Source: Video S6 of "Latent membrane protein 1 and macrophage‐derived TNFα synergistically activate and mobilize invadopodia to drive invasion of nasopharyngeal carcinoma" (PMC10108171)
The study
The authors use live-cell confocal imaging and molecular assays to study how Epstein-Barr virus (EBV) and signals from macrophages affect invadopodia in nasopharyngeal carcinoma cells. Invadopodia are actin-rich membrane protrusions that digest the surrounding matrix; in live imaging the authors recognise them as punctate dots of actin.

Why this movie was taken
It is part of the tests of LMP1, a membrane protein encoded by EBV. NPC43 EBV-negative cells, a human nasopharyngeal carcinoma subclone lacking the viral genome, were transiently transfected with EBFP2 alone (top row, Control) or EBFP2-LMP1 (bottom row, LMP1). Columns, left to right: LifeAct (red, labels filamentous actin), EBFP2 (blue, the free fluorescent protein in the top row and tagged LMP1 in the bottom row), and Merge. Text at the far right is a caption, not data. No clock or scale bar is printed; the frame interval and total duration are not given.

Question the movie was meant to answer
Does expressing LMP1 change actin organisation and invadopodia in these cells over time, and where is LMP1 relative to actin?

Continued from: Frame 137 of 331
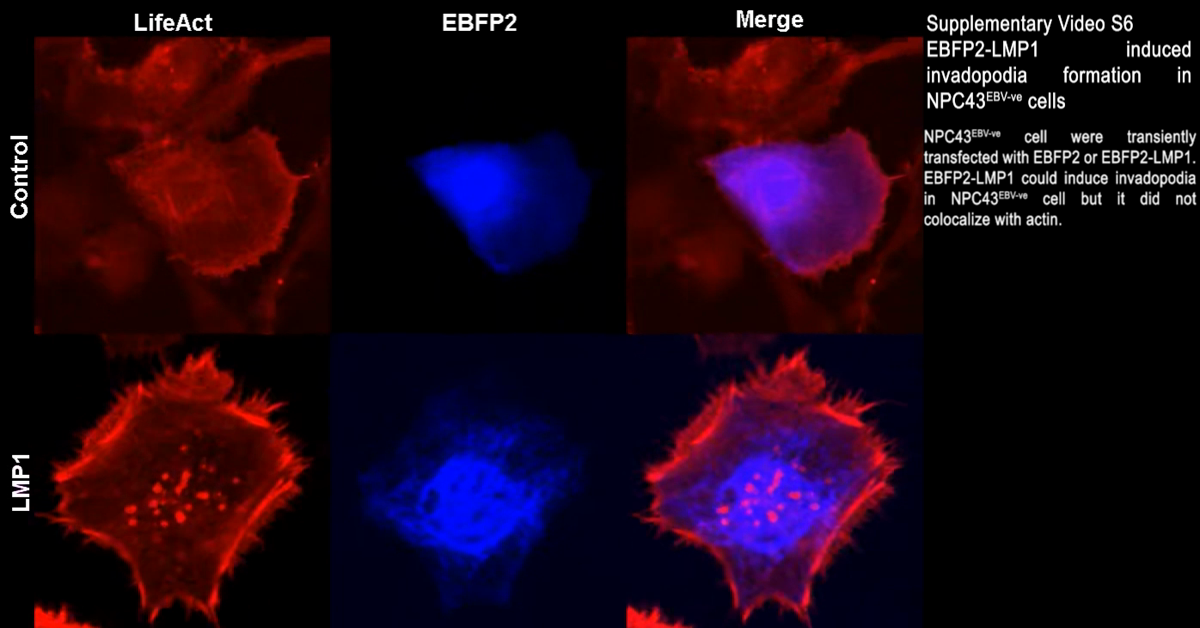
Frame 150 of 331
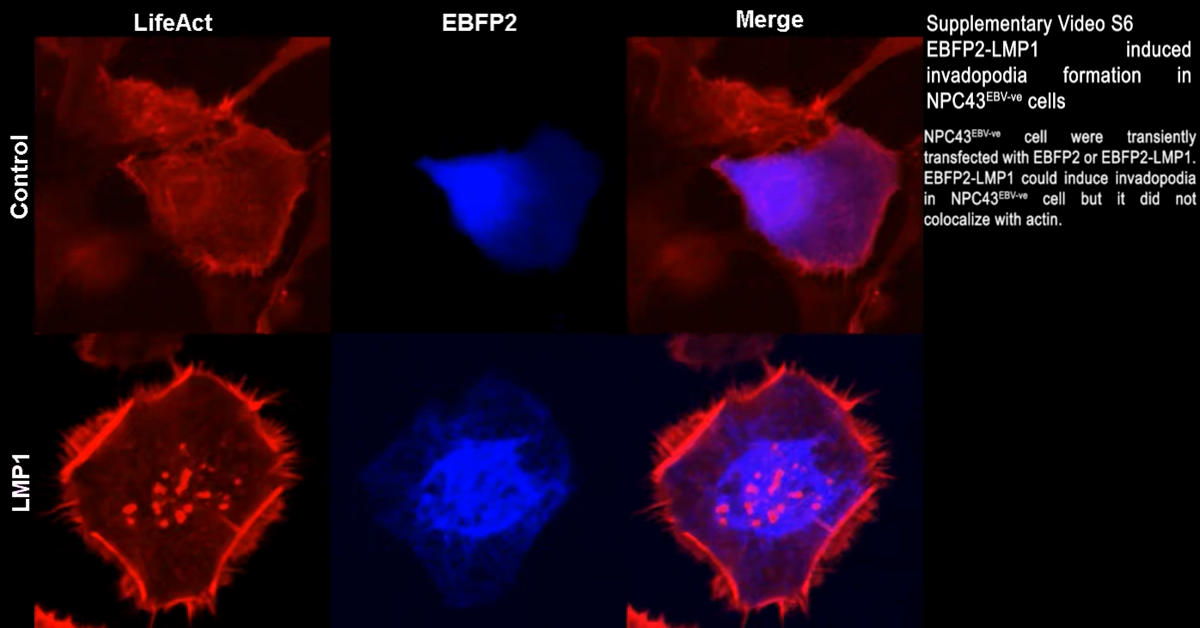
The LMP1 cell exchanges local protrusion for broad spreading while its invadopodial cores hold their positions and refill. The ruffling upper lobe collapses first, leaving a spiky actin arc. The forked tail then fills out into a wider lower end, and fringed lamellae extend beyond the straight bundles on the upper and lower flanks. Branched actin assembly probably pushes these new edges while myosin-tensioned bundles remain between older adhesions. A thin actin strand appears across the cell below the cluster, then shortens to a stub on one flank bundle, possibly a transient contractile fibre.

The cores keep their spacing, and those on the lower side, including the recent additions, become markedly fuller, while the weakened upper and outer ones recover little. LMP1 membranes regather into an angular mass that extends over more of the upper puncta, so renewed overlap does not quickly rebuild those cores. Many large puncta still occupy LMP1-poor gaps.

The control cell narrows its rear to a point and pulls back part of its broad front as a neighbour's actin-rich process reaches its upper edge. It forms no punctate cluster despite this contact.

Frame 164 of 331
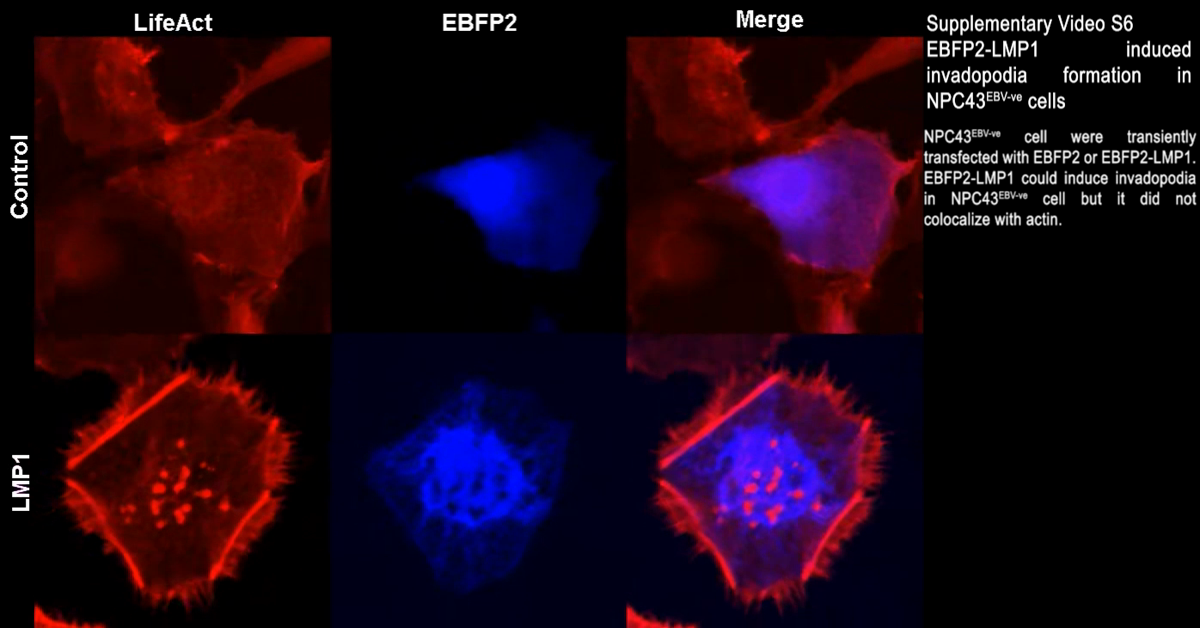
The LMP1 cell gathers scattered edge actin into a few long, straight cables while thinning its invadopodial cluster at one margin. The lamella on the upper flank first collapses into spikes. The bundle behind it then straightens and thickens into one cable between two corners, with a new spiky lamella spreading beyond it. Myosin II probably aligns these filaments between adhesions while branched actin pushes the membrane outside them. The stub left from the transverse strand disappears, supporting a transient fibre.

The central cores keep their spacing, but the outer ones on one side shrink and dim as the central ones stay bright, so local turnover is more likely than uniform defocus. LMP1 membranes reach toward the upper shoulder and form a coarser mesh, with several central cores sitting in its gaps, again favouring local exclusion without proving it.

The control cell sharpens its tapered rear and pulls its lower front into a corner near a neighbour's process. It still forms no clear punctate cluster.

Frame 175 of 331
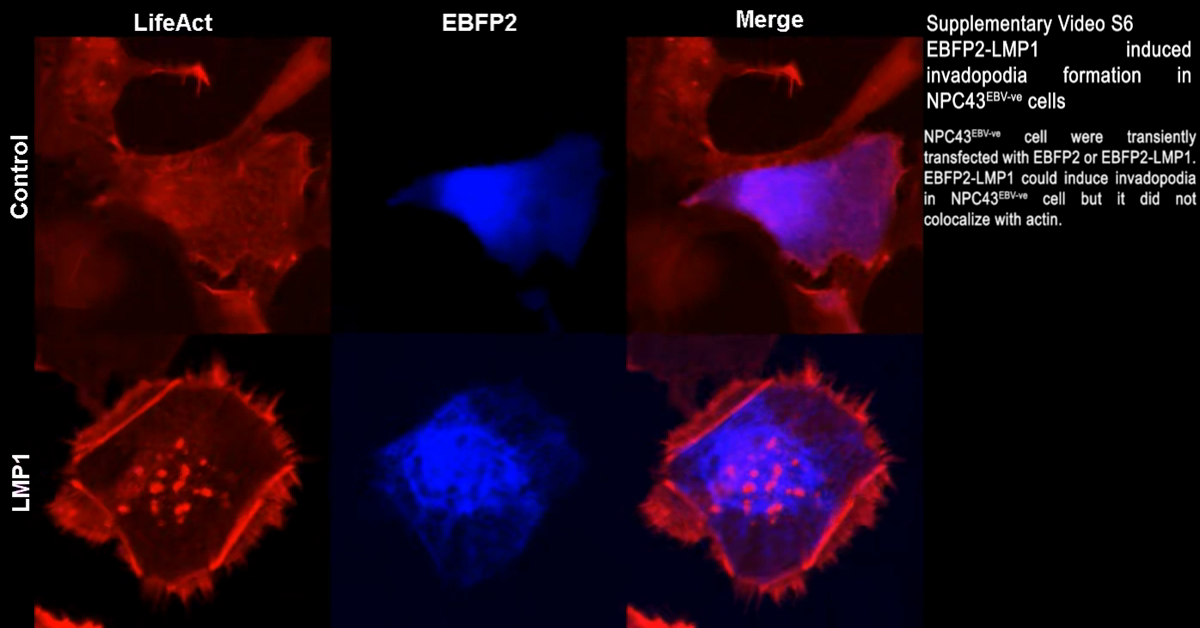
The LMP1 cell releases part of its contractile cortex and pushes membrane past it, while its invadopodial cluster loses cores on one side and recovers one on the other. The long upper-flank cable thins and dims as the lamella beyond it widens. A dense actin lobe then bulges from the corner between the two cables on the far flank, probably where branched actin assembly outpaces weakened myosin tension. On the opposite lower flank the cable stays strong and lengthens, so tension is lost locally.

The central cores keep their spacing and most of their actin. Several puncta on the side of the strong cable fade almost completely, while the outlying core that had recently dimmed on the other side brightens again. Such opposite changes point to local turnover more than to defocus. LMP1 membranes become rounder and finely mottled, and the large gaps partly close around persisting cores, although LMP1 stays lower in the cores than beside them. Exclusion by actin cores therefore cannot alone set gap size.

The control cell lengthens its tail and notches its lower edge as a gap opens to the neighbour below, still without a punctate cluster. An EBFP2-negative neighbour shows a few faint actin dots, so sparse dots alone do not indicate LMP1 activity.

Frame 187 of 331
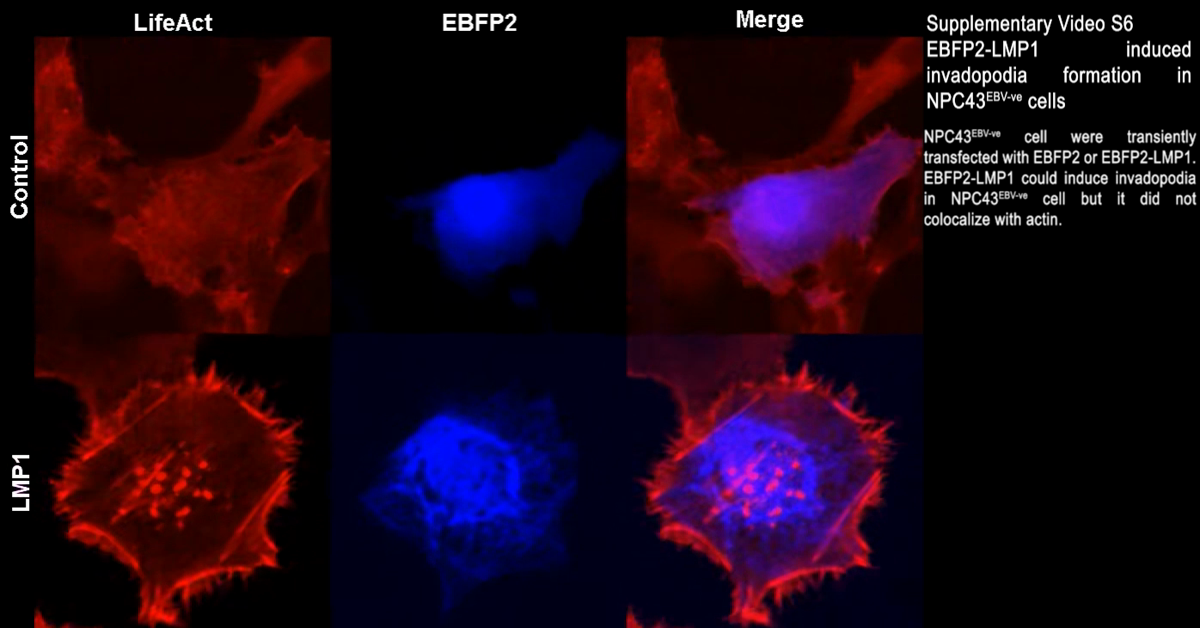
The LMP1 cell is thickening the actin network around its invadopodial cores while its cable-bound margin breaks into spikes and arcs. The dense side lobe collapses first. A ruffling lamella then spreads past the opposite lower cable, which thins and is left inside the new edge, before that edge bows inward between corners and the lower end narrows into an actin-rich tail, probably through myosin tension.

The central cores persist and look fuller again, so their recent dimming was reversible. Short actin streaks appear beside them on one side, roughly parallel to the upper cable; they may be contractile fibres linking cores, as in podosome clusters, or fibres brought into focus. LMP1 membranes tighten within a curved border, with strands reaching outward, yet show no matching streaks.

The control cell spreads a ruffling lower front, extends a narrow upper process and shortens its tail. Its brightest EBFP2 becomes a round, probably nuclear region, still without a punctate actin cluster.

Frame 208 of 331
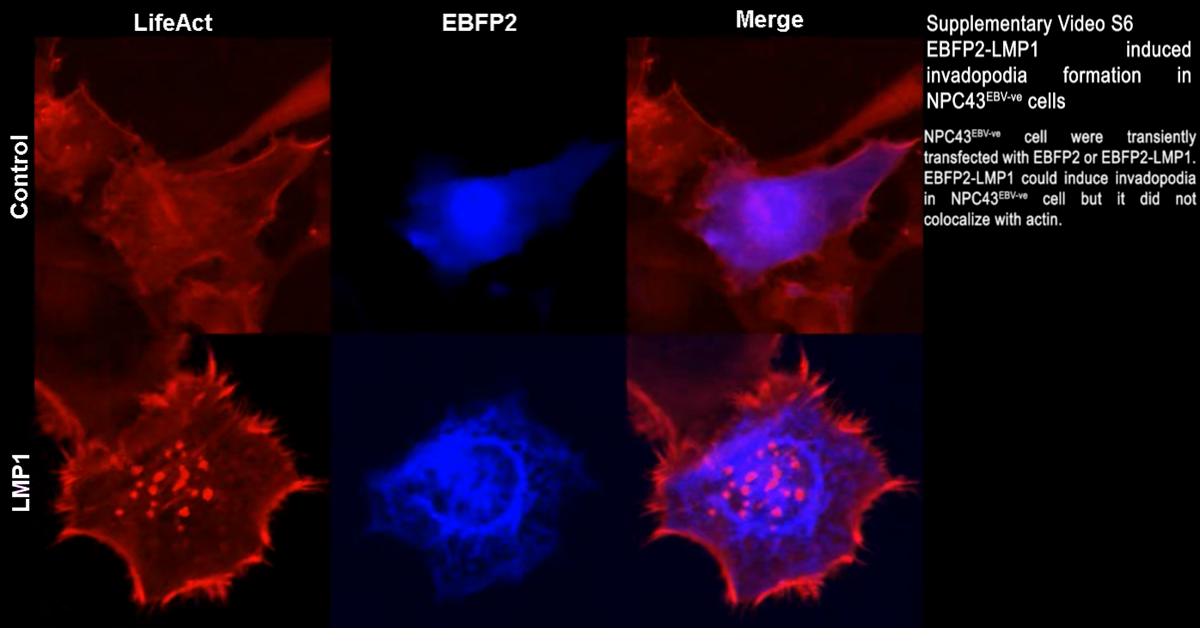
The LMP1 cell dismantles its long contractile cables while its invadopodial cores stay in place. The lower-flank cable fades first as the narrow tail fills into a broad base between two corners. The upper-flank cable follows and is almost gone by the end, while a dense, spiky actin lobe grows at the top and a side corner sharpens. Lower edges still bow inward, so myosin tension probably shifts to cortical arcs rather than disappearing.

The streaks beside the cores also fade while the cores remain, now more clearly separated. If those streaks were contractile fibres linking cores, they are not needed to hold the cluster together, though focus could contribute. LMP1 membranes resolve into a smooth arc around one side of the cluster, possibly tracing the nuclear border, with many cores in darker areas inside it, again without LMP1 enrichment.

The control cell replaces its thin tail with a blunt, ruffled end, draws in its lower front and narrows its upper process along a concave actin edge. A faint central actin streak appears, but no punctate cluster.

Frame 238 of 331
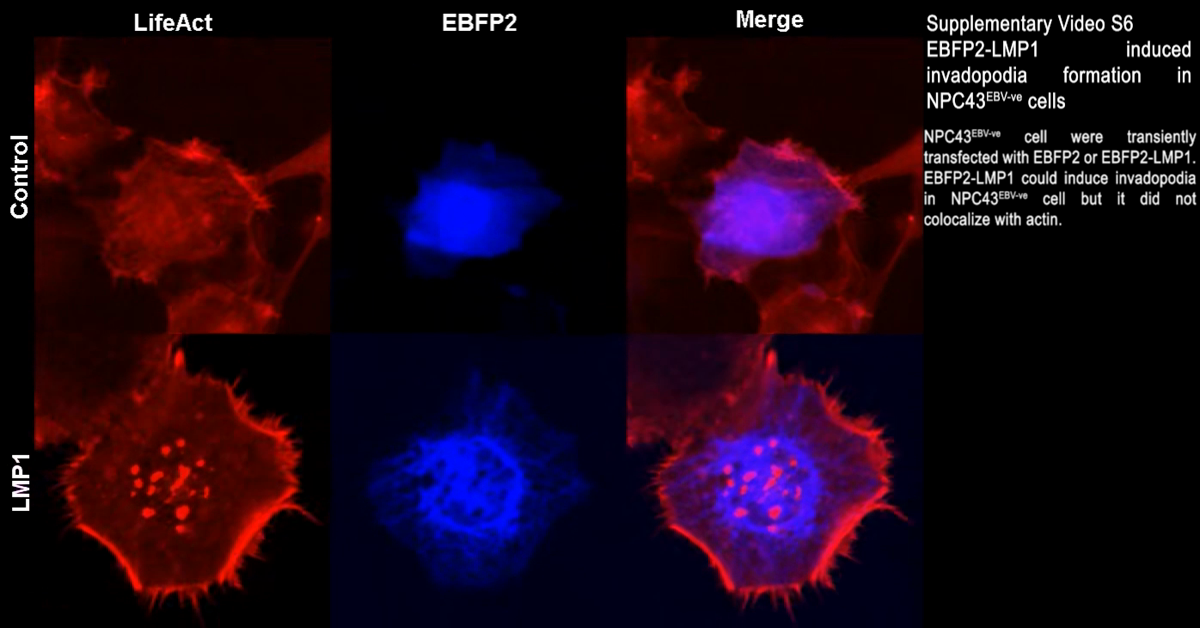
The LMP1 cell is redistributing actin among its invadopodial cores while rebuilding its contractile margin. Most cores keep their positions, but two lower cores enlarge and two upper ones build up from faint specks, while the outlying core on the lower flank fades out. Such opposite changes within one cell fit independent polymerisation and disassembly at each core better than a uniform focus shift. The dense upper lobe flattens beside a neighbour's edge, and thick cables return along both lower flanks with short spikes outside them, so the earlier cable loss was temporary.

The smooth LMP1 arc does not disperse: it extends around the lower side of the cluster into a nearly closed rim with a mottled centre and fine strands radiating outside. A rounded rim of this size strengthens the suggestion that LMP1 membranes outline the nucleus, with the cores beneath or beside it, though no nuclear marker is present. The larger cores still occupy LMP1-poor gaps.

The control cell holds its narrow process, then withdraws it quickly, probably after adhesion release, and its links to the upper neighbour part. It then spreads a ruffling lamella over its upper side. Fine internal fibres appear, but no punctate cluster, so even abrupt detachment and respreading do not produce one here.

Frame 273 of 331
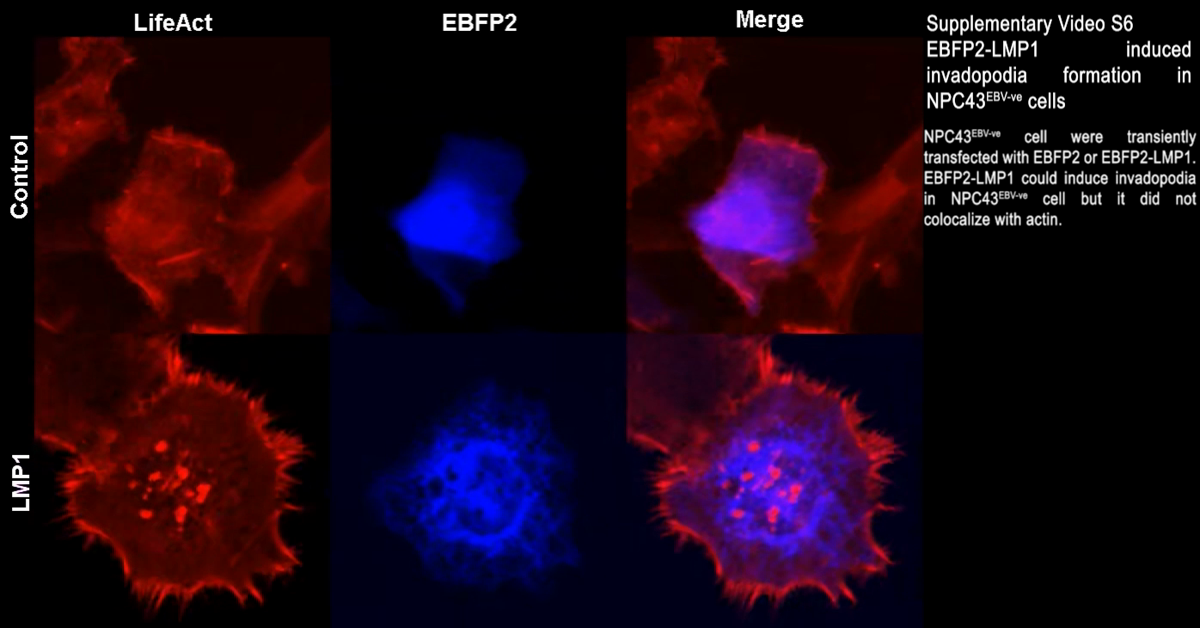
The LMP1 cell is remodelling individual invadopodial cores while its margin trades long cables for short arcs. The number of cores hardly changes, but their sizes diverge. One of the two uppermost cores fades, a large lower core breaks into smaller dots, and near the centre and on one flank actin gathers into larger, irregular cores. Individual assembly and loss, or fusion and splitting of neighbours, could explain this. The other upper core drops out only briefly and returns in the same place, so a core's site can outlast its actin, unless focus slipped for that moment. The lower-flank cables thin, and radial spikes then ring most of the rounder cell, with small inward-bowed arcs between them, probably where tension is spread over more, smaller adhesions.

LMP1 membranes coarsen into a mesh while keeping the curved rim around the lower side. Large cores, including the uppermost, still sit in its gaps.

The control cell withdraws its outer corner and narrows. As the lower neighbour contracts into a dense actin mass and retreats, a thin EBFP2-filled tail extends that way, either protruding or being pulled. A short thick actin bundle appears at its lower side, unlike a cluster of puncta.

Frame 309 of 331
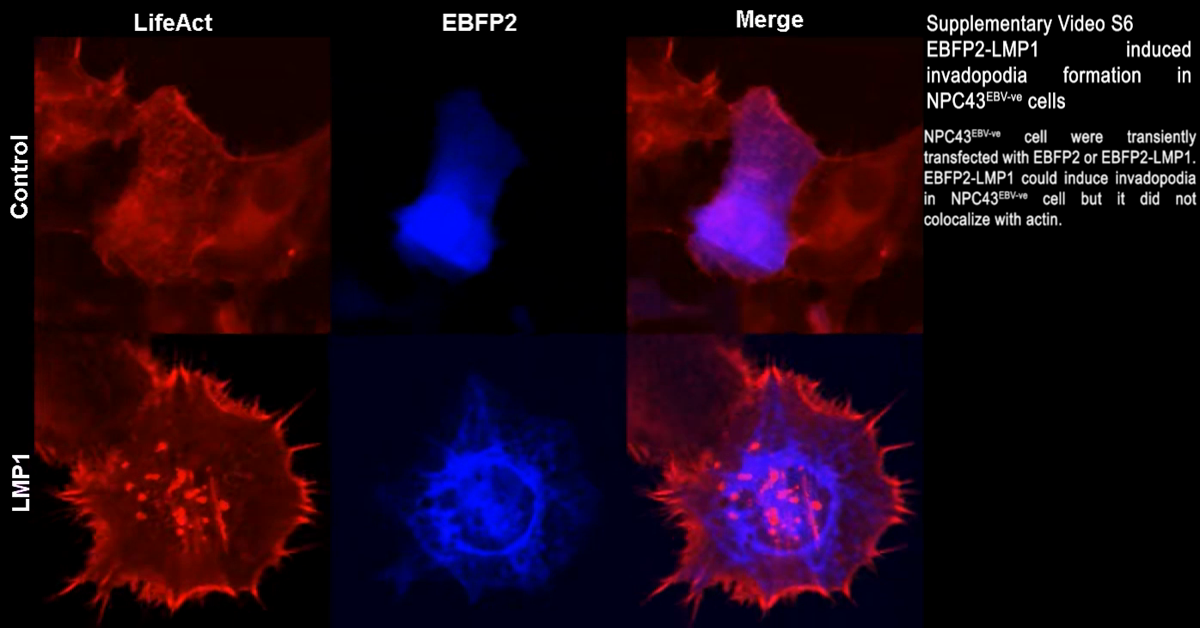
The LMP1 cell is enlarging its invadopodial cluster on one side and building straight actin fibres beside it. The large irregular core on one flank breaks early into smaller puncta, and new cores then appear beyond it, below and toward the fibres, while older cores on the opposite side stay in place. The count rises from about 16 to 20, so new assembly as well as splitting adds cores. A faint streak beside the cores soon strengthens, gains roughly parallel neighbours, then shortens before one long fibre stands out. These are probably transient actomyosin bundles; their return while nearby puncta persist argues against a pure focus change, though focus may contribute.

LMP1 membranes sharpen into a curved rim enclosing a mottled centre, and this rim shifts toward the same side as the new cores. Strands reach the upper margin, but none match the fibres. The smooth, enduring rim keeps the nuclear border plausible. Actin flares briefly where a neighbour's edge meets the cell, and fine spikes lengthen along the margin, probably filopodia or retraction fibres.

The control cell withdraws its thin tail and loses its lower bundles, then rounds that end while its upper end lengthens above a concave edge. Fine actin specks scatter over it, but no compact cluster forms.

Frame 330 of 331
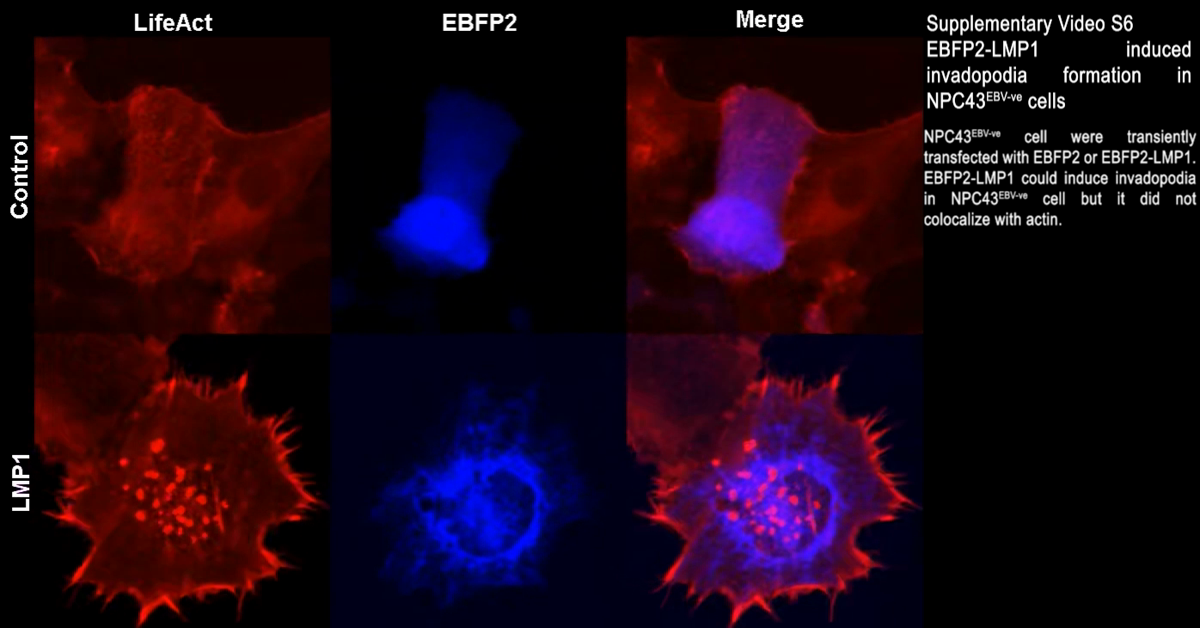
The LMP1 cell is adding discrete cores to its invadopodial cluster while dismantling the actin fibre beside it. The elongated actin patches give way to rounder, more separate puncta, the count reaches its highest level, about 23, and the outlying upper core enlarges as the long fibre shortens and thins. Opposite changes so close together suggest local actin turnover, although focus could sharpen some cores. At the upper margin, a ruffling lobe flares briefly and collapses into an inward-bowed edge between spiky corners, while a thick bundle forms along the lower edge and then weakens, probably as branched actin assembly and myosin tension alternate.

LMP1 membranes lose their strong strand toward the upper margin but keep the curved rim, further favouring a nuclear border. Some cores overlap the mottled LMP1 inside it, others lie clear, and none is visibly enriched.

The control cell straightens its upper body and spreads its lower end into a pointed foot. Actin draws into a straight line where it meets a neighbour, probably a contact-side cable, but no puncta cluster. The contrast thus lasts throughout filming and fits LMP1 promoting invadopodia by signalling, but one cell per condition, with cores present from the start, cannot show their induction.

